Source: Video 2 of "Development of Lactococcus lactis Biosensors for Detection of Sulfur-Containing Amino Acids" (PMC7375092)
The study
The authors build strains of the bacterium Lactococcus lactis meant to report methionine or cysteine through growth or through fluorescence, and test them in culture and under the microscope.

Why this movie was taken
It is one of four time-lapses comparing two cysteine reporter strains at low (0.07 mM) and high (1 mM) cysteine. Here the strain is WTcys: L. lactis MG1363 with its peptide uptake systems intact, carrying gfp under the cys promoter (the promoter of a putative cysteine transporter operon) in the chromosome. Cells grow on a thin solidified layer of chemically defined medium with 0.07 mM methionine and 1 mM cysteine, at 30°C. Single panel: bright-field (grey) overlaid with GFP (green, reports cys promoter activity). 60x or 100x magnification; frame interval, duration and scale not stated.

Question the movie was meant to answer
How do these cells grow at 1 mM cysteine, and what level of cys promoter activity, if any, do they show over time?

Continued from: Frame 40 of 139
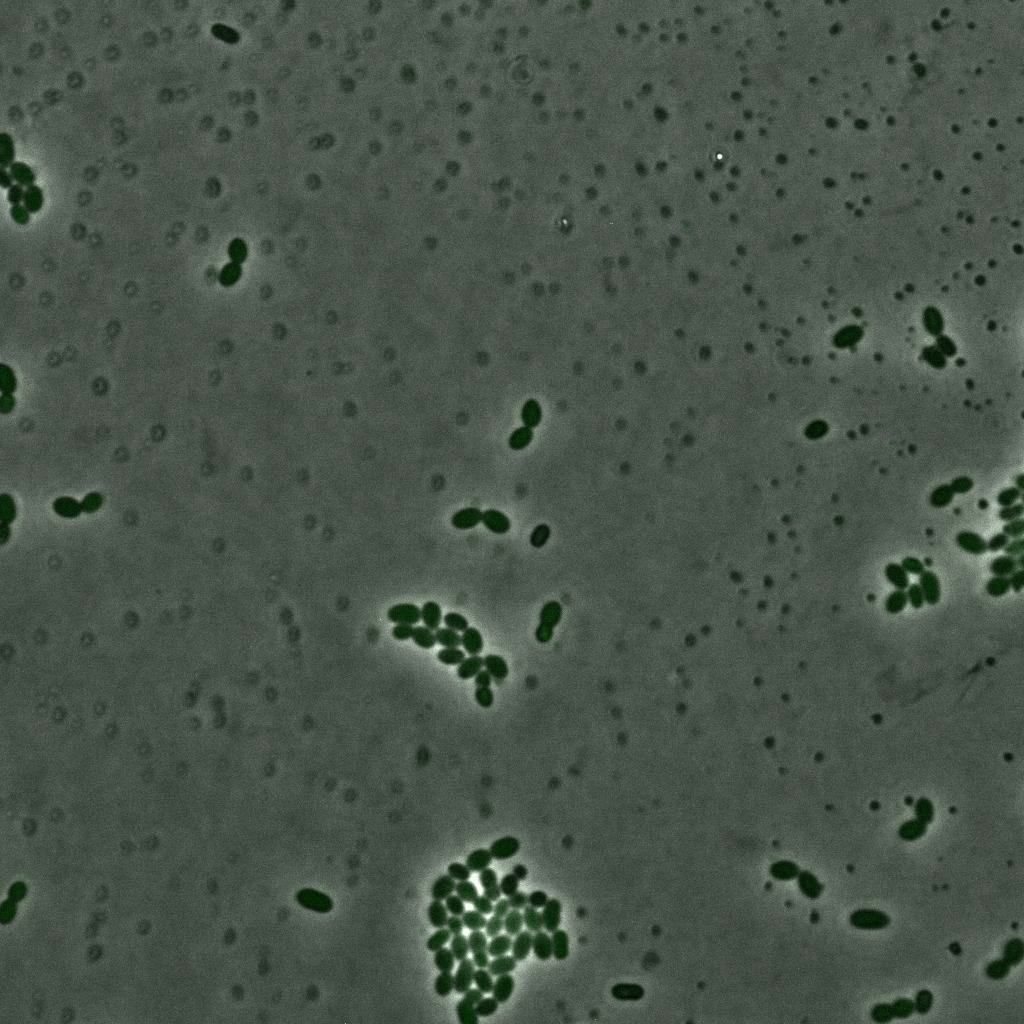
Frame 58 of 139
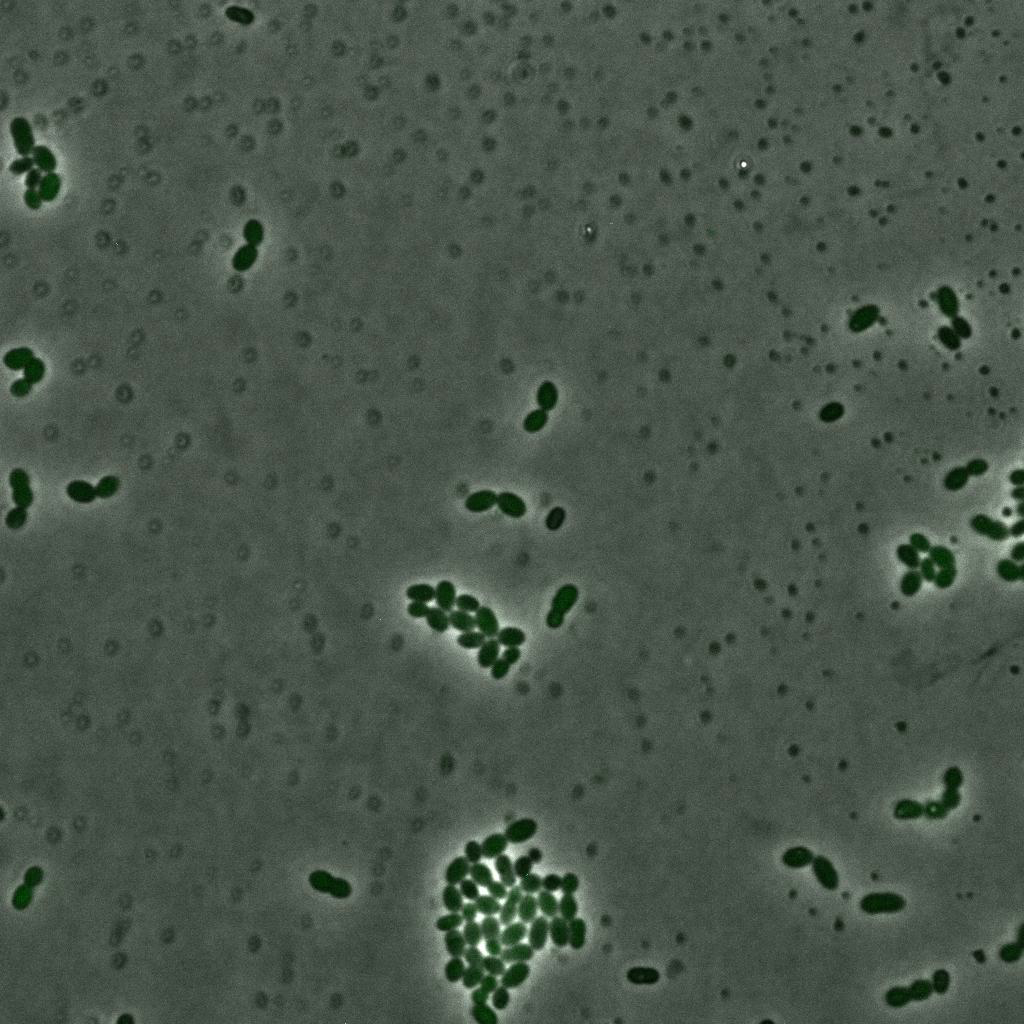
Slow enlargement now turns into division: cells elongate, then septate at midcell. Near the lower right, the bent pair roughly doubles in size and pinches into a chain of about four, which stays joined and opens at its hinges. The isolated ovoid to the left of the large patch gains a waist, and the long member of the compact group splits into two lobes. A long single nearby lengthens without a waist. The slow start therefore fits lag better than arrest, though cells are clearly out of step.

The central dark single and the dark rod beside the large patch do not grow. With neighbours now dividing, this strengthens the idea that they are damaged or dormant. The central patch's tip folds alongside its neighbours early and then holds, more like sliding than division.

GFP strengthens in a few cells: one of the lower-left pair brightens by nearly half without lengthening, so it is accumulating new GFP. The population as a whole hardly changes, yet growing cells hold or slightly raise their weak signal while they enlarge. Synthesis must therefore keep pace with dilution, so the cys promoter is probably active at a low level in growing cells.

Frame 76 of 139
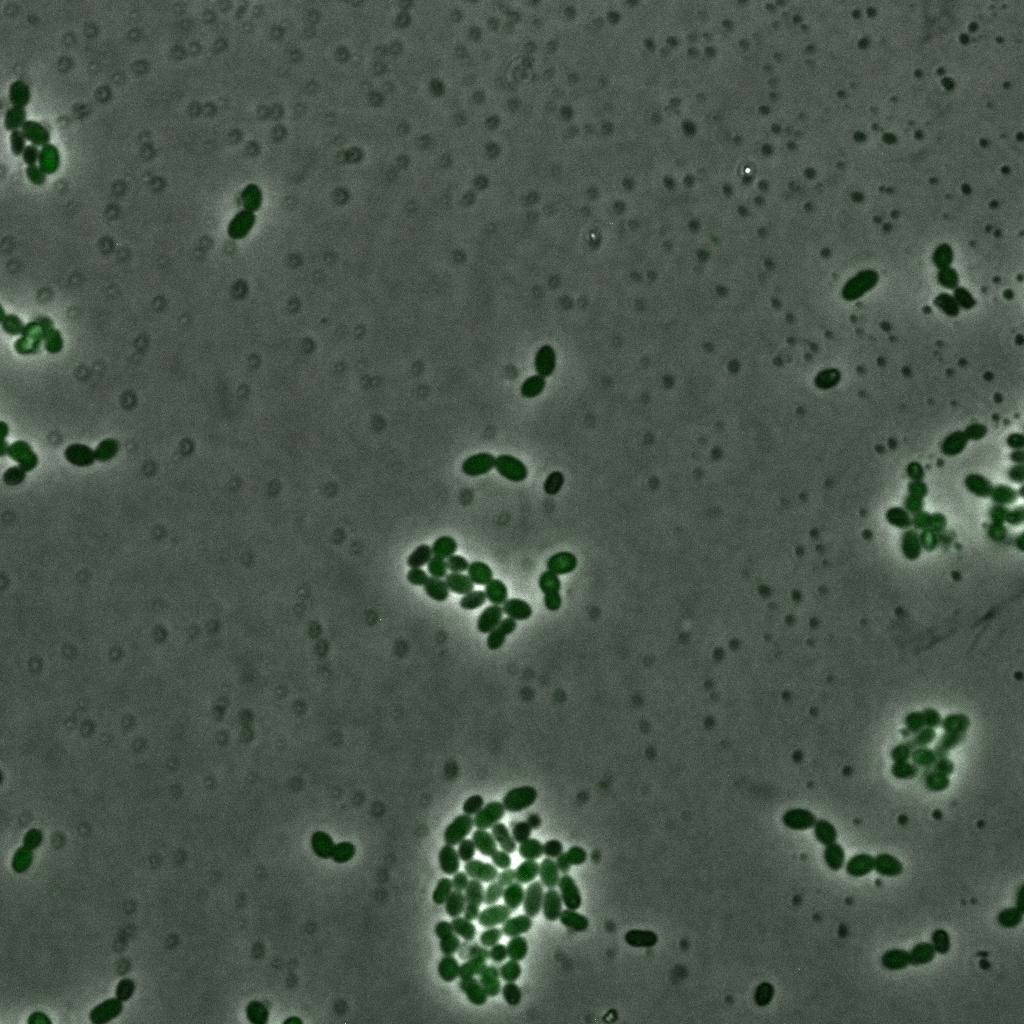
Growth accelerates but stays very uneven between lineages. The chain near the lower right lengthens, curls on itself and packs into a cluster of about a dozen cells, probably because daughters stay attached and the growing chain buckles. That is more than one doubling, while the central dark single, the dark rod beside the large patch and the pair above the central dark single barely change. The medium therefore supports rapid division, and the differences probably come from unequal lag or cell damage rather than cysteine supply.

Other cells complete one round. The waisted ovoid left of the large patch becomes a bent pair, the long rod at lower right forms two lobes, and its neighbouring pair becomes three. In the trio, only the upper member divides; its two darker partners do not, which supports impairment.

GFP now rises where cells grow. Isolated growing singles and pairs brighten by about 15-30% and the large patch's interior by about a fifth, while the dark cells stay flat and the stalled pair fades. One left-edge cell brightens strongly without dividing. Rising signal in enlarging cells means new GFP outpaces dilution, so cys promoter activity is modest but not off, even at the stated 1 mM cysteine.

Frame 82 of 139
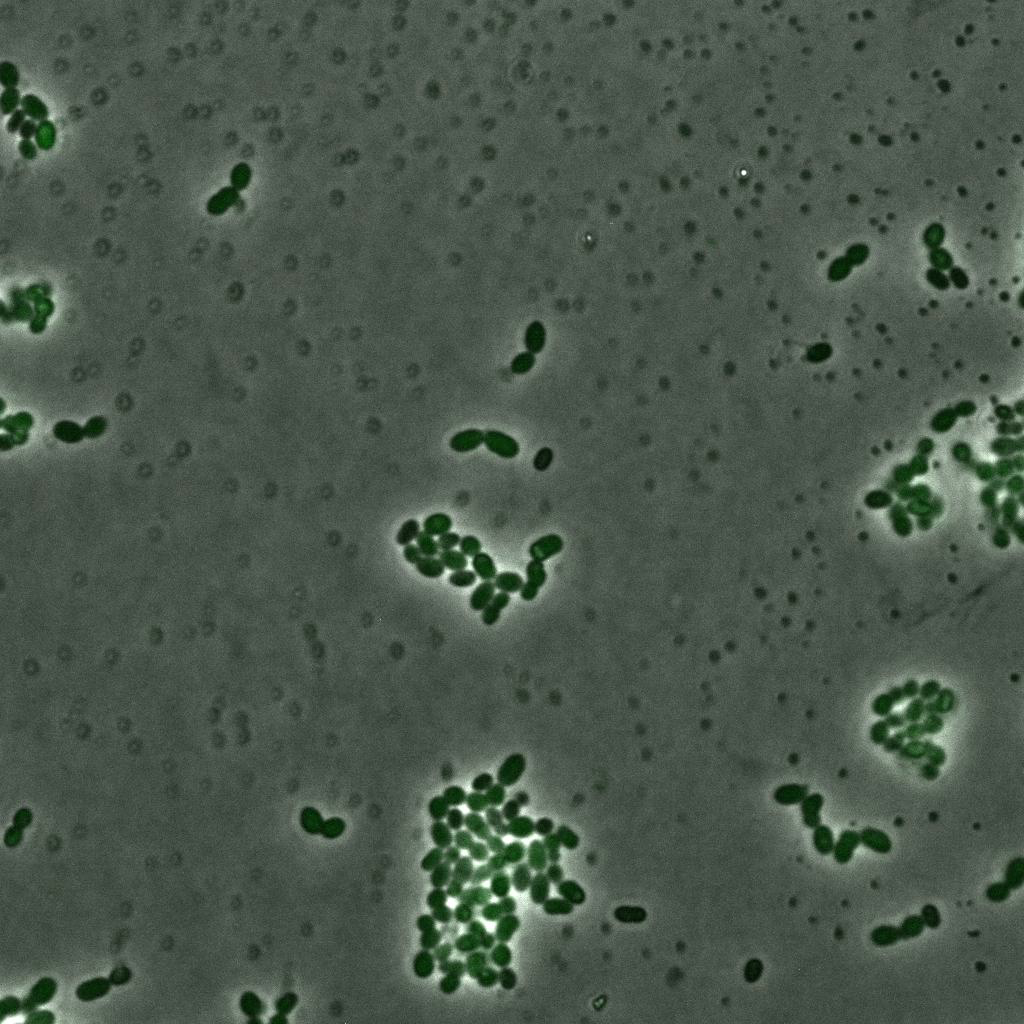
The faster lineages keep adding cells, while division and chain mechanics shape how each colony spreads. The cluster near the lower right gains several members and widens, still mostly as a packed layer. The five-cell chain below it keeps its number, but its end cells lengthen and it folds abruptly into a sharper zigzag late in the interval. Growth probably loads the chain until a flexible septal joint gives way, though a passive slip could look the same. The long single near the trio pinches into two lobes. The short chain beside the central patch swings against it, and its uppermost cell shows a pale midcell band, possibly a forming septum.

One cell fails instead. The brighter member of the lower-left pair suddenly shrinks and pales near the end of the interval, losing about a quarter of its peak GFP from one frame to the next. Its envelope has probably failed, letting water and some GFP escape, though viability was not tested.

The dark central single, the dark rod and the trio's darker partners still do not grow. In growing cells GFP edges upward, and one left-edge cell stays much brighter than its neighbours, so weak cys promoter activity varies from cell to cell.

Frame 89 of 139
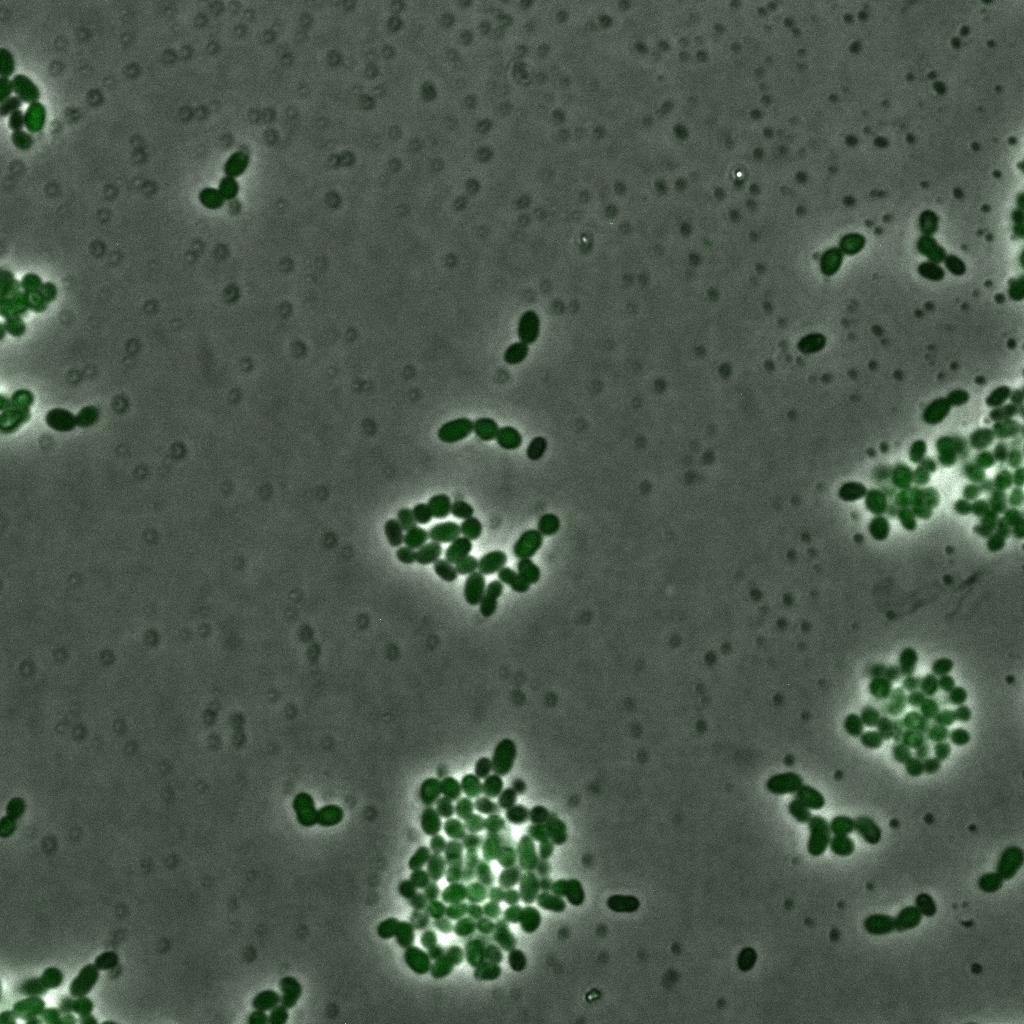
The growing lineages go through another round of division, and crowding now shapes their colonies. The cluster near the lower right gains several cells and rounds into a disc with single cells jutting from its rim, probably because daughters push outward while contacts and liquid film hold them together. The large patch bulges on its lower left flank, and cells in the central patch rearrange around an open gap, so growth pressure is relieved by sliding and buckling.

The pale midcell band I suggested was a septum is confirmed: that cell pinches there and becomes two. The right-hand cell of the pair beside the dark central single also divides, the upper-left pair becomes a bent trio, and the zigzag chain gains cells.

The dark central single and dark rod still add no length, strengthening the case for damage or dormancy. GFP keeps rising slowly in dividing cells, including isolated ones with no neighbours to add glow, while the stalled pair above the dark single goes on fading. A signal that climbs through division points to ongoing cys promoter activity at a modest level, although thicker or tilted cells and autofluorescence may add to it.

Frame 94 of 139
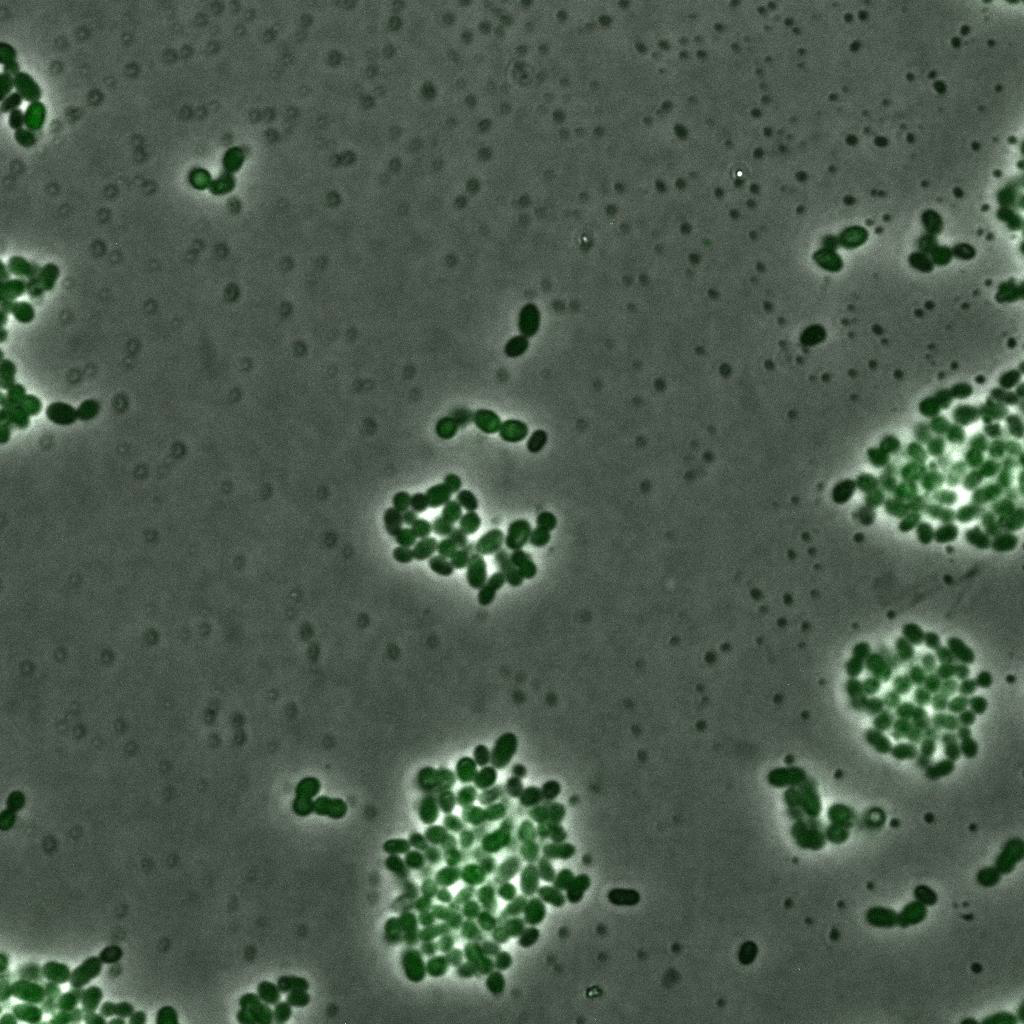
The growing lineages keep dividing, and the added mass drives both colony spreading and movement out of plane. The disc near the lower right gains many cells and about half again its area, and the colony above it closes its internal gap by growth and sliding. Blurred, brighter cells in that colony's left lobe become a flatter, more even sheet, so overlap adds to the signal there.

In smaller chains, the long cell beside the dark central single divides, one daughter blurring as if lifted. The pair at upper right becomes three cells. The zigzag chain folds more tightly while its end cell gradually turns into a pale-centred ring, probably tipped on end or out of focus, though lysis is possible. A tipped cell presents more GFP along the optical path, so isolated bright cells need not express more.

The dark central single and dark rod remain unchanged. GFP in the growing population is still creeping up, while the stalled pair loses more of its signal. Cys promoter activity therefore still appears to outpace dilution in growing cells, although tipping and crowding now exaggerate the difference.

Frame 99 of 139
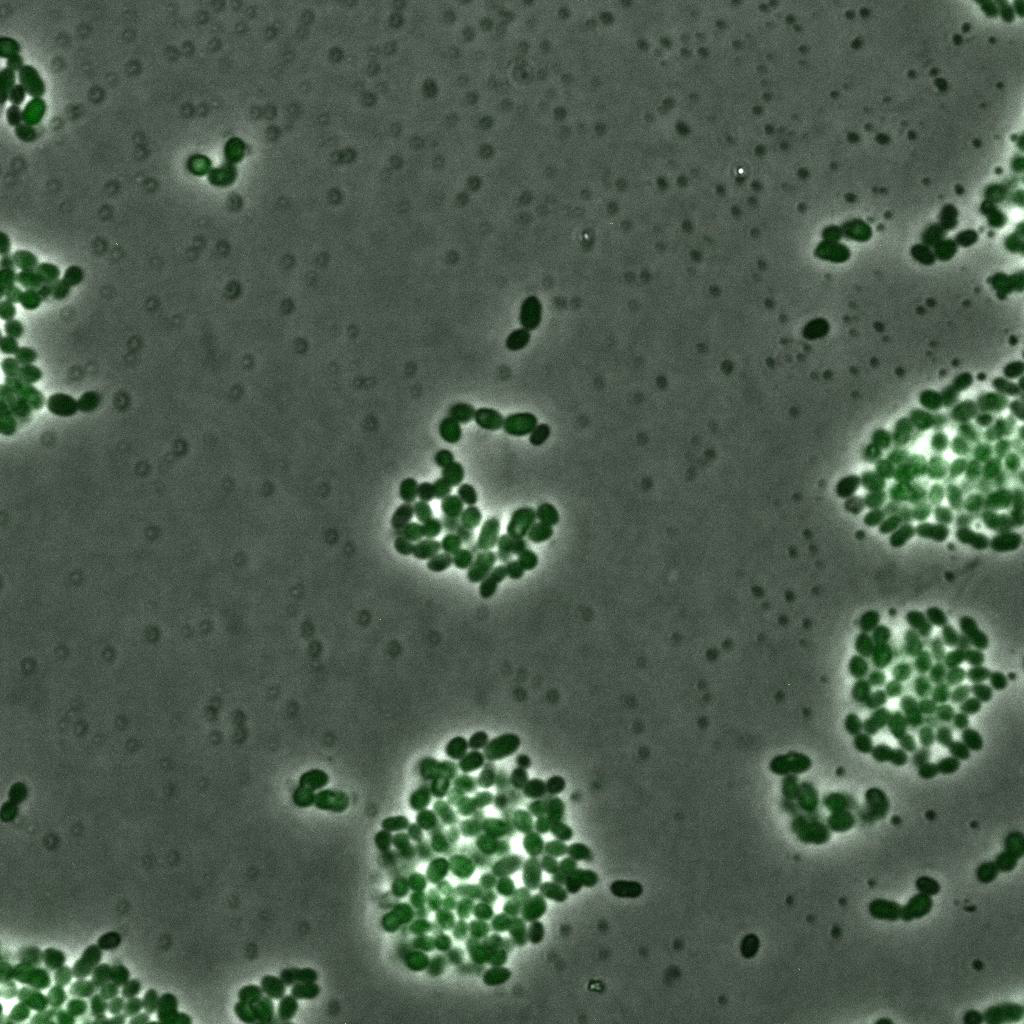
The growing colonies now spread by rearranging as much as by adding cells. The disc near the lower right becomes squarer and opens gaps near its lower rim, and a larger gap appears inside the colony above it. Dividing cells probably push their neighbours outward faster than newborn cells fill the space behind, with packed cells sliding or buckling to relieve the pressure. The central patch pushes a short arm of attached cells toward the chain above, and the lower-left colony advances along its free flank.

Cells that had left the layer settle back. The ring-like end cell of the zigzag gradually becomes a solid, curved cell, so my lysis suggestion now looks wrong and tipping more likely. The lifted daughter beside the dark central single also sharpens into the chain, whose far end now touches that single.

That single and the dark rod still do not grow. The GFP rise levels off: isolated growing cells and the disc interior hold their signal, and only the large colony still gains slightly. A blurred, brighter area in the right-hand colony is probably overlapping cells. Synthesis from the cys promoter now roughly balances dilution.

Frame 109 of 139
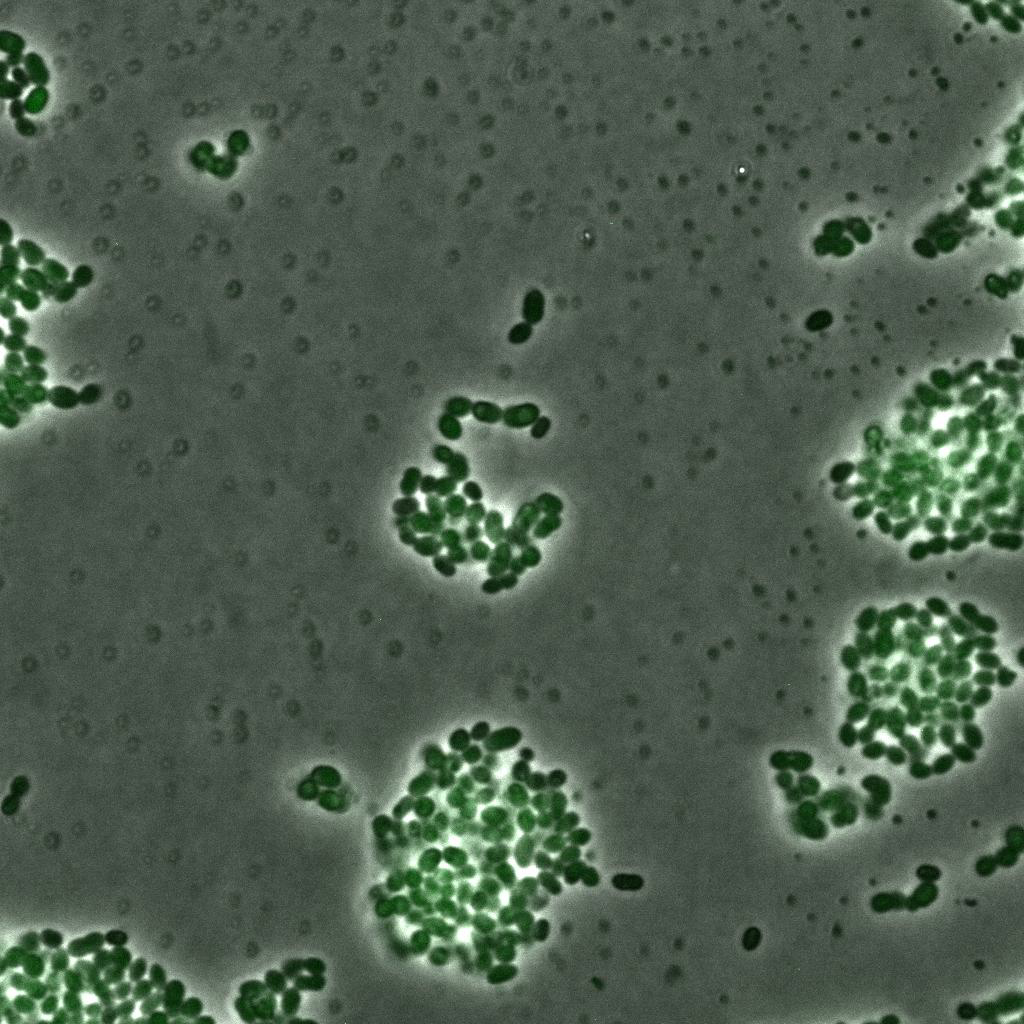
The growing lineages still add cells, and crowding now makes them merge and leave the single layer. Near the upper right, the edge colony pushes outward early and meets the short chain in front of it, whose cells then blur and overlap, probably because trapped cells ride up or tip when they cannot slide sideways. The small group beside it packs into about five cells, the lower-left colony advances, and cells fill gaps in the large, disc-shaped and central colonies.

Orientation also keeps changing. One rim cell of the right-hand colony turns ring-like midway and stays so, while the pale-centred end cell of the upper-left trio darkens into what look like two lobes, so tipping and perhaps division fit better than lysis.

The central dark single and dark rod still do not grow beside these active lineages. GFP reaches a plateau: growing cells and colony interiors stop gaining signal midway, well above the level they had before fast growth, and one left-edge cell remains much brighter. Overlap brightens the blurred patch on the right. Modest cys promoter activity with cell-to-cell variation fits, now no longer outpacing loss.

